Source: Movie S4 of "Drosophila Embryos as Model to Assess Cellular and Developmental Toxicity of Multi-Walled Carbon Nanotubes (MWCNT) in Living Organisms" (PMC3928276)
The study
The authors inject MWCNTs into the ventral side of early Drosophila embryos (syncytial blastoderm, before cells form) and follow the embryos live to test whether the nanotubes affect cells and development.

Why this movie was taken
It is part of the look at macrophages (haematocytes), the motile phagocytic cells of the embryo's innate immune system. Green is Jupiter-GFP, a microtubule-binding protein that outlines cells; the caption identifies bright green spots as debris of dead cells. Red is the dye DiI carried by the MWCNTs (injected at 1 mg/ml in 10% DMSO/water). The white arrowhead marks a macrophage. Single panel, live confocal imaging, 840 min after injection (960 min after fertilisation), near the end of embryogenesis. The caption gives one frame per minute for 120 min, but the file has only 45 frames, so the true frame spacing is uncertain. No clock is visible in the frames supplied and no scale is stated.

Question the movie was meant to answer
How do macrophages behave late in embryogenesis in an embryo containing MWCNTs, and where is the red label relative to them over time?

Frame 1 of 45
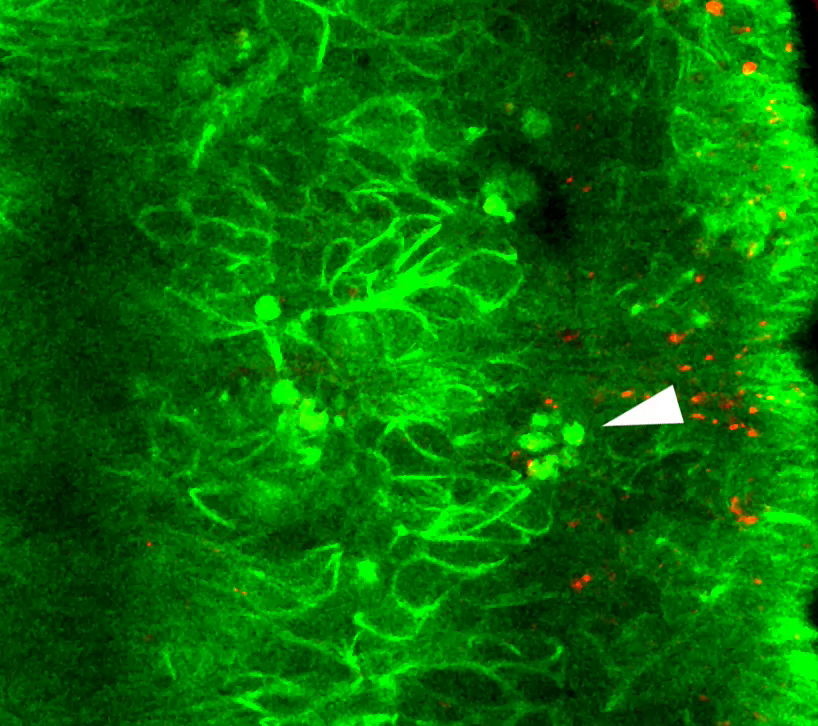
The tissue here is a nearly finished Drosophila embryo, about 16 hours old, in which macrophages share space with differentiating organs. Jupiter-GFP marks microtubules, which sweep around rounded cells as curved bundles in the interior and fill the dense layer at the embryo's edge, probably epidermis. In other work, macrophages born in the head mesoderm disperse through the embryo, crawl between tissues and engulf apoptotic cells, recognising them through receptors such as Draper and digesting them in phagosomes. The test is whether these cells still behave this way with nanotubes present, and whether they also take up the nanotubes.

The indicated macrophage already appears loaded: several bright, rounded debris bodies are packed together as they would be in separate phagosomes, although its own membrane cannot be traced. Debris still this bright has probably not been fully degraded. Similar bodies deeper in the embryo may lie in other macrophages or be uncleared corpses.

DiI is mostly in scattered puncta in and just beneath the edge layer, with few in the interior. A few puncta touch the macrophage's debris cluster, but one optical plane cannot separate uptake from contact, and DiI that has left the nanotubes would look the same. Motility cannot be judged yet.

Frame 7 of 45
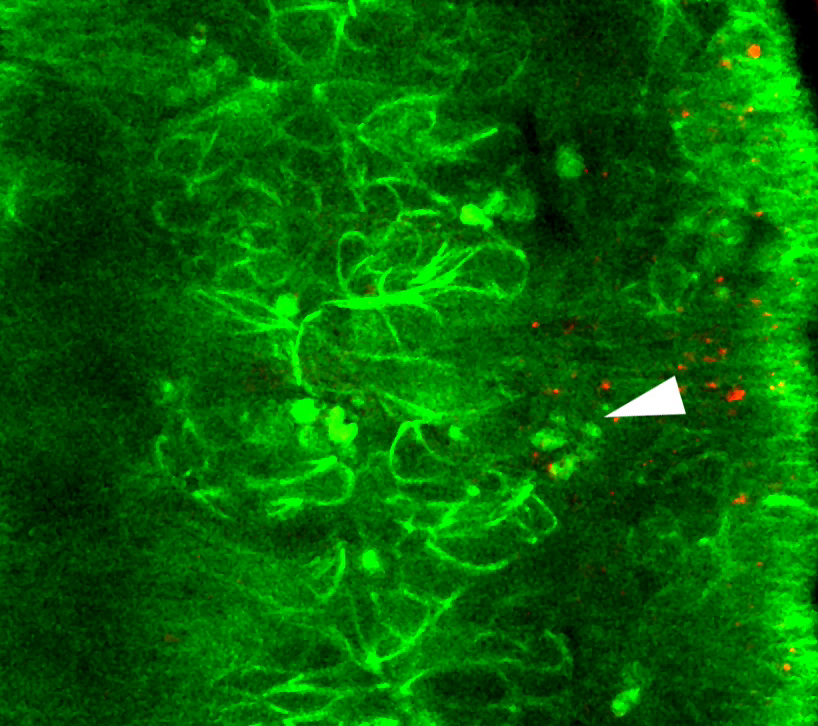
The indicated macrophage makes a short excursion and comes most of the way back, already carrying DiI with its debris. Over the first four frame steps its debris bodies shift together toward the embryo's edge by more than a body's width, then about two thirds of that is undone by frame 7. Nearby microtubule bundles drift outward only about a third as far, and a DiI punctum just outside the cluster stays almost still, so tissue drift alone cannot explain the trip. The cell is probably probing its surroundings, as wandering macrophages do. Several bodies dim at the far point and then return, which fits the cell tilting or leaving the focal plane better than digestion.

Another DiI punctum keeps the same place on the flank of one debris body throughout the trip. Chance contact is therefore unlikely; attachment or uptake is favoured, though the plane cannot show which. Most DiI remains near the embryo's edge.

Another debris-bearing body, beside the dark cavity, stretches late in the interval and its bright part shifts inward, against the tissue drift. It may be a macrophage changing shape, but its membrane is not visible. The microtubule fan nearby persists, so the surrounding cells keep their basic organisation.

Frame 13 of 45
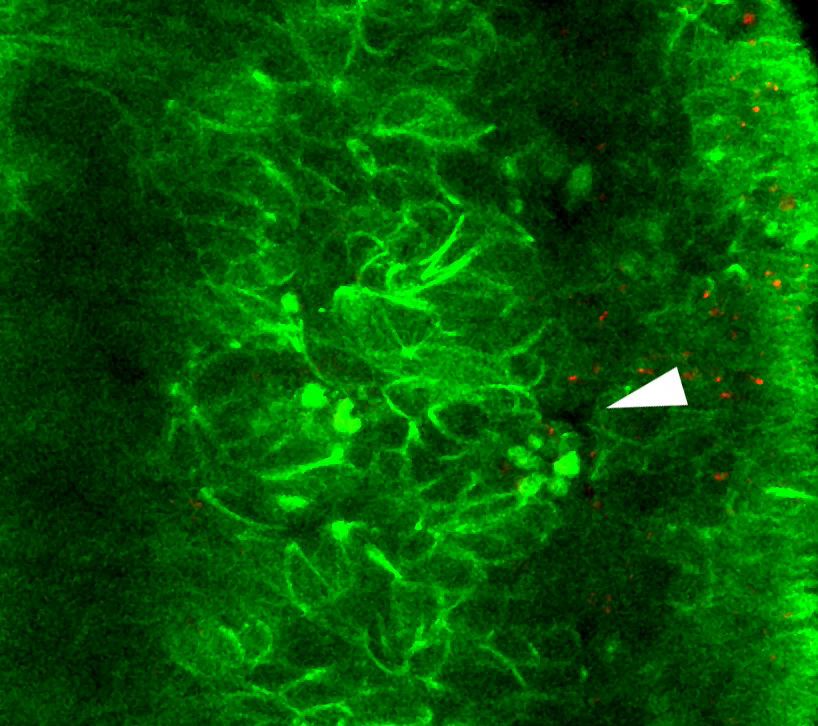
The indicated macrophage regroups its load. Its debris stays loosely arranged for most of the interval, then within about one frame gathers into a tight rosette. The edge-facing body moves inward toward its neighbours while the deeper debris pair only drifts with the tissue. The cell has probably rounded up or retracted a process, drawing its phagosomes together, and a dark gap now borders it. Several bodies also brighten, but nearby microtubule patterns change too, so a focal shift may contribute and new engulfment is not shown.

The DiI punctum on the flank of one debris body holds its place until the regrouping, and afterwards a fainter DiI signal lies on the same flank. The label thus appears to be rearranged along with the debris, which supports stable attachment or uptake, although the dim signal leaves the identity of the punctum less certain.

Near the cavity, the other debris body reverses its earlier inward shift, moving outward beyond the tissue drift as it dims. That fits a motile macrophage leaving the plane, though debris carried passively is possible.

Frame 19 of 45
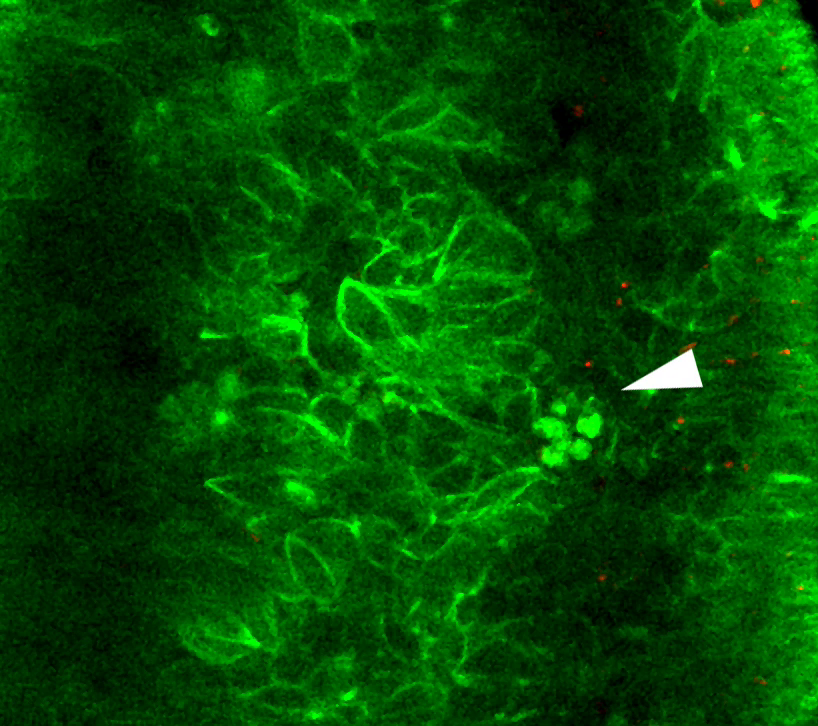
The indicated macrophage is now migrating and carrying its load as a unit. Its rosette of debris bodies moves along the flank of the microtubule-rich cell mass and slightly toward the embryo's edge, while the nearby microtubule fan barely shifts. Most of this travel comes in the first half of the interval, then the cell slows. The bodies stay bundled, as expected for phagosomes inside one cell. Their more even brightness may be a focal effect.

The deeper debris pair also moves, steadily inward past nearly stationary bundles, and ends as a dimmer, rounded group. It is thus probably in a second macrophage. By the dark cavity, a faint multi-body cluster likewise drifts inward, probably a third. For a few frames dim DiI puncta sit on this cluster's inward margin and shift with it, so it too may carry some label.

A brighter DiI punctum ahead of the indicated cell moves only slightly as the cell approaches, so that label is probably in the tissue. By contrast, faint DiI stays on the flank of the same debris body as the rosette travels, so the cell probably carries a little label inside or on its surface. The nanotubes have not abolished motility.

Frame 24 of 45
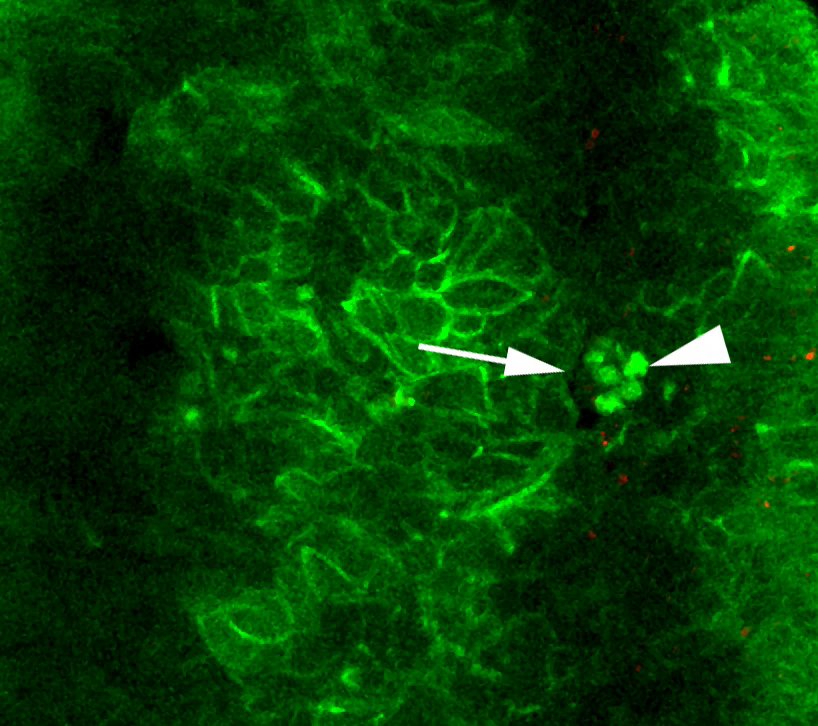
The indicated macrophage keeps migrating and speeds up again, moving away from the microtubule-rich cell mass toward the embryo's edge. It creeps for the first two frames, then travels faster, well beyond the small outward drift of the cell mass. Its debris bodies stay in one rosette, so it carries its phagosomes as cargo. A dark space opens ahead of the cell, then borders its trailing side. The cell is probably crossing a fluid-filled gap, which would resist it little, though unlabelled cytoplasm could also look dark.

The DiI punctum ahead stays visible until the rosette is nearly beside it, then disappears, while other puncta appear behind the cell. Engulfment is possible, but surrounding microtubule patterns also change, so puncta may simply be entering and leaving the plane. Most DiI remains outside the rosette.

The deeper debris moves inward before stalling, supporting a second motile macrophage. The cluster by the cavity vanishes within one frame, probably out of plane.

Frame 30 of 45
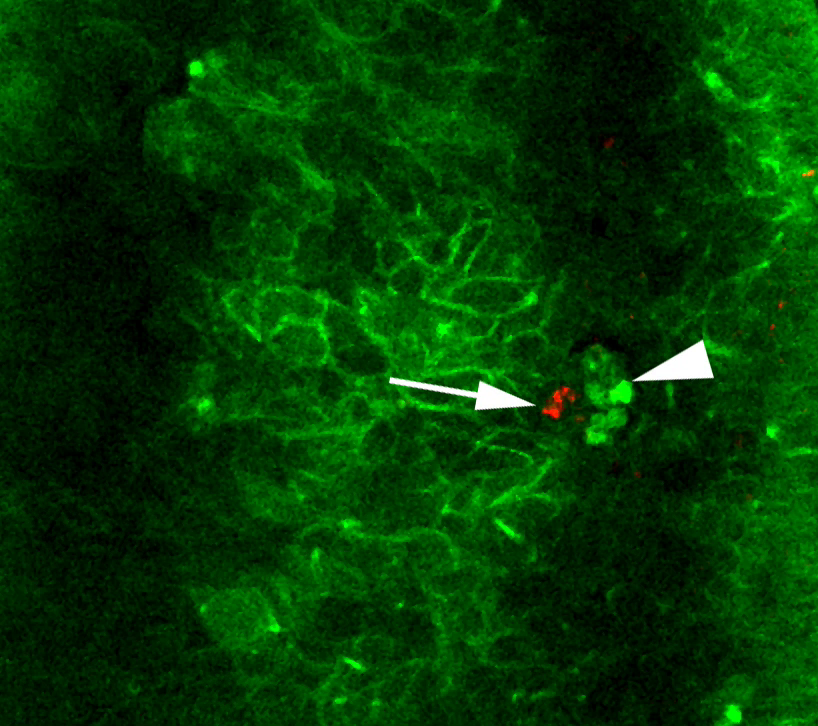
The indicated macrophage is probably carrying nanotubes as well as debris. A large DiI cluster appears beside its rosette within one frame, too abruptly for gradual collection of the sparse puncta, so the cluster more likely entered the focal plane as the cell rolled or shifted in depth. The macrophage continues slightly outward, then reverses toward the microtubule-rich cell mass. The DiI cluster follows both movements by about the same amount while the mass barely shifts. It also seems to lie in faint Jupiter-GFP signal between rosette and gap, probably the macrophage's own cytoplasm. The gap closes on that side as dark space opens beside the rosette.

Shared movement makes uptake the best explanation so far, though surface attachment or a second cell alongside remains possible. The cluster elongates toward the debris, then becomes a ring of puncta and shrinks. It stays apart from most of the debris, suggesting separate compartments. My earlier use of the rosette as the cell's limit was too narrow.

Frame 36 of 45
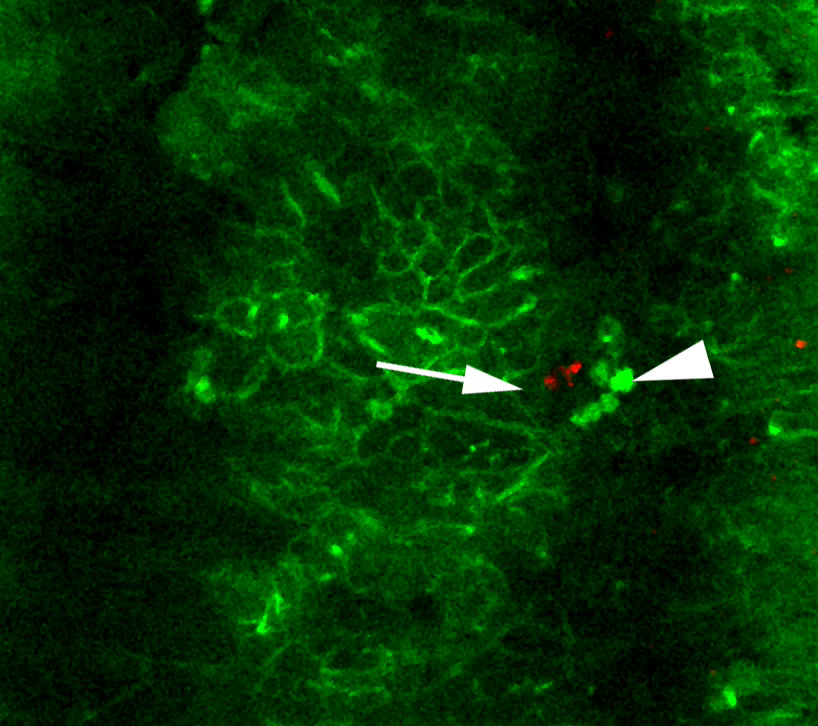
The indicated macrophage has stopped travelling and is reshaping, spreading the load it had held as a tight rosette. From the middle of the interval its debris bodies separate: the nearest ones line up in a short row reaching back toward the microtubule-rich cell mass, and another moves away at the opposite end. The cell is probably elongating or extending a process and carrying phagosomes into it, although its membrane remains unseen and a changing focal plane could alter the pattern.

The DiI cluster stays beside the debris at a nearly constant distance, following a small inward shift and then an outward one while the adjoining cell outlines barely move. This strengthens the case for nanotubes carried in the same macrophage. The cluster also slides along the debris's flank and alternates between compact and split forms, as several mobile vesicles would. It still does not merge with the main debris bodies, and a neighbouring cell or surface attachment remains possible. The earlier shrinkage did not continue, so it is not evidence of nanotube loss.

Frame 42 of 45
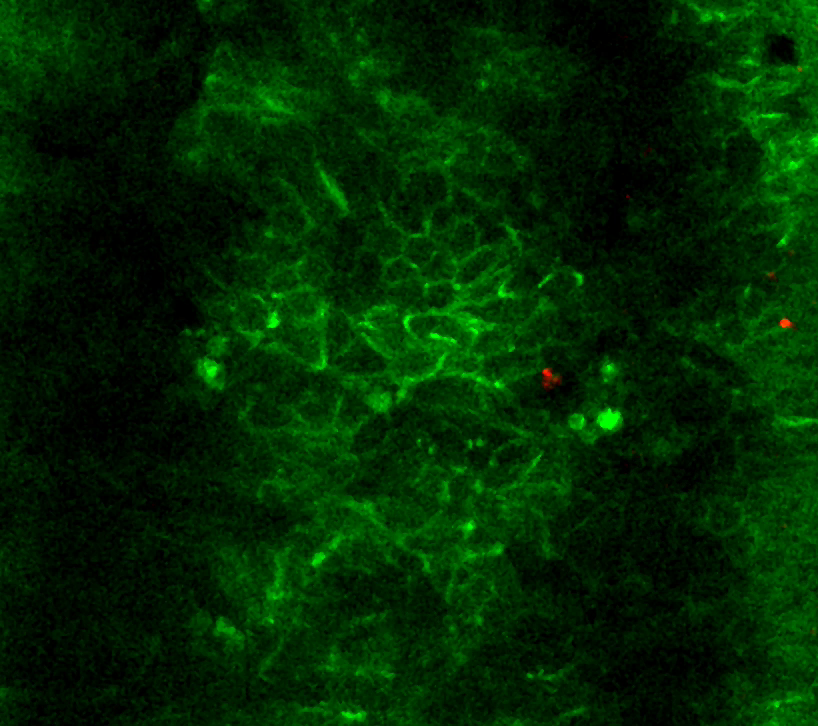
The indicated macrophage is moving again, and its debris and DiI travel largely together. Debris and cluster first hold nearly still, then over about three frames shift back toward the microtubule-rich cell mass and along its flank, and finally rebound slightly. The cell mass barely moves and a DiI punctum near the embryo's edge drifts the other way along the flank, so tissue drift cannot explain this. Shared reversals favour uptake by one cell, though the debris travels farther and swings around the DiI, so the cell is probably turning or rearranging its contents.

The DiI cluster compacts at the margin of a dark, rounded space. This may be a large vacuole, but a nucleus or an extracellular gap would also exclude Jupiter-GFP.

The debris row shortens to one body over about two frames, and that body becomes ring-shaped like a phagosome cut in section. Microtubule patterns change too, so refocusing is likelier than digestion, and my earlier process extension now looks less secure.

Near the embryo's edge, another debris body, inside a halo of weaker Jupiter-GFP, shifts outward well beyond the local drift and then drops from view. The halo is probably cytoplasm, making this another motile, loaded macrophage.

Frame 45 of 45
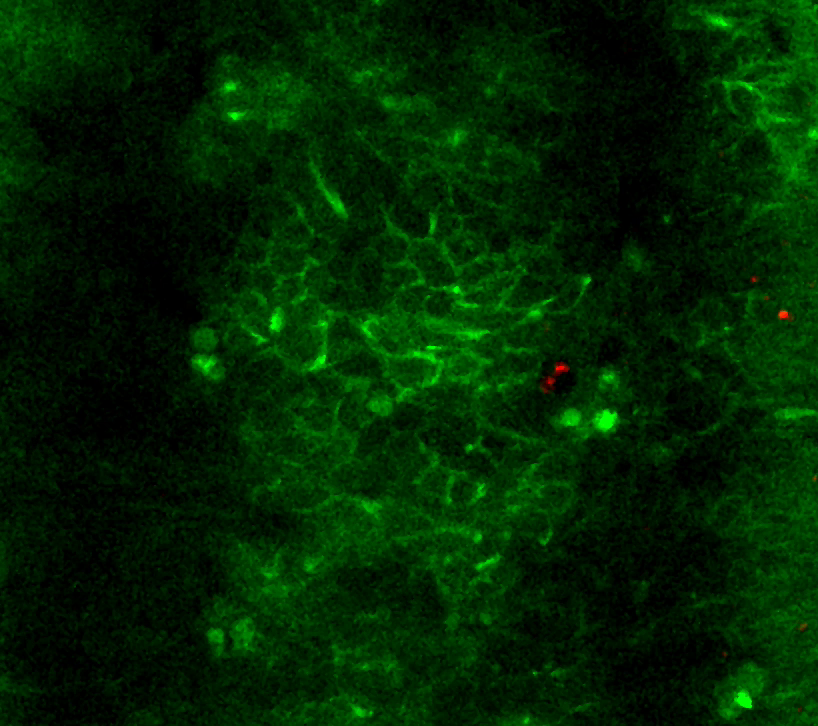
The indicated macrophage has paused while its probable nanotube cargo rearranges. Its main debris bodies barely move, yet the DiI cluster, compact for the first two frames, abruptly separates into two groups lying across the dark, rounded space, then swings to an oblique line a frame later. Puncta turning within this space favour a fluid-filled vacuole over a nucleus, as I had left open, though an extracellular pocket or a neighbouring cell's vacuole remains possible. DiI still stays apart from the debris. The ring-like body now looks filled, probably a focal change.

Near the embryo's edge, the haloed debris body comes back into view and shifts inward, so this other loaded macrophage probably left the plane only briefly.

Overall, macrophages here still carry debris, and the indicated one clearly moved. The most prominent DiI at the end is the cluster that travelled with it. The few puncta left near the edge do not show that macrophages gathered the rest, because Jupiter-GFP dims across the whole field, probably by bleaching, and the edge tissue drifts outward. Uptake is likely but unproven, and without a control, normal speed or clearance cannot be claimed.

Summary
Embryonic macrophages crawl between organs and engulf apoptotic cells. Here, bright Jupiter-GFP debris marks probable phagosomes, although no macrophage membrane is resolved. Frame spacing is uncertain: frames are 1 min apart by the caption's rate, or about 2.7 min if the file spans 120 min. The latter looks likelier, since companion files also hold fewer frames than their captions imply.

The indicated macrophage first moved toward the embryo's edge and most of the way back (frames 1–7; 0–6 or 0–16 min), with a DiI punctum fixed on one debris body's flank. It gathered the load into a rosette by frame 13 (12 or 33 min), then migrated toward the edge through frame 24 (23 or 63 min), past a cell mass that moved little. A large DiI cluster appeared beside it at frame 26 (25 or 68 min), reversed direction with it and stayed close. The debris spread into a row by frame 36 (35 or 95 min). The last frame (44 or 120 min) shows fewer debris bodies and DiI inside a dark space. Other debris clusters also moved, including one in a halo near the edge, so several macrophages were probably active. Focal changes probably explain many appearances and losses; muscle twitching, which starts around this age (PMC11175612), may contribute.

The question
Partly answered. The macrophage remained motile, alternating movement, pauses and rearrangement while retaining debris. This shows that nanotube exposure did not abolish movement or debris carriage. In unexposed embryos, too, corpse load does not slow macrophages (PMC7612538). Without an uninjected control or reliable timing, this movie cannot show normal speed or clearance.

DiI was first mainly scattered near the edge. One small punctum accompanied the macrophage's debris in frames 1–11, and fainter label stayed on the same flank to about frame 21. From frame 26 a large cluster travelled beside the main debris bodies. Shared movement makes uptake likely. A single plane without a membrane marker leaves attachment, a neighbouring cell or DiI released from the nanotubes possible. Edge puncta fell from about 60 to a handful, but Jupiter-GFP also dimmed to about a third and the edge drifted outward, so this is not evidence of collection by macrophages. The authors title their companion movie of younger macrophages as showing that nanotubes are not readily engulfed, so the large cluster may be an uncommon event.

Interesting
First, the large DiI cluster and the debris stay apart (frames 30–45), perhaps because one macrophage sorts nanotubes and corpses into separate compartments. The early punctum touching a debris body suggests that separation is not absolute. Confidence is moderate for separation, low for sorting. Z-stacks with a macrophage membrane marker and Rab7 or LAMP reporters could test this.

Second, DiI puncta reorient inside a dark, rounded space (frames 42–45). Vacuoles in embryonic macrophages exclude cytoplasmic GFP and typically hold engulfed corpses (PMC7428013), so this one would be unusual in holding DiI. A dark gap also borders the rosette in frame 24, where an arrow, the sign for nanotubes in companion captions, points two frames before the cluster appears; continuity between the two spaces is uncertain. It could be a fluid-filled vacuole, perhaps swollen by the nanotubes, or an extracellular pocket. Confidence is low to moderate; membrane and fluid-phase labels, with vehicle and DiI-only controls, would help.

Third, some debris stays at the top of the display range while surrounding Jupiter-GFP falls to about 40%. Acid weakens EGFP (pKa about 5.9, PMC4207750), and engulfed corpses in fly embryos acidify maximally in about 25 min (PMC7612538), so these phagosomes may be weakly acidified or newly filled. Confidence is low, because clipping hides real changes and individual bodies cannot always be followed through focal changes. A pH-sensitive probe or LysoTracker, compared with uninjected embryos, could show whether nanotubes slow phagosome maturation.

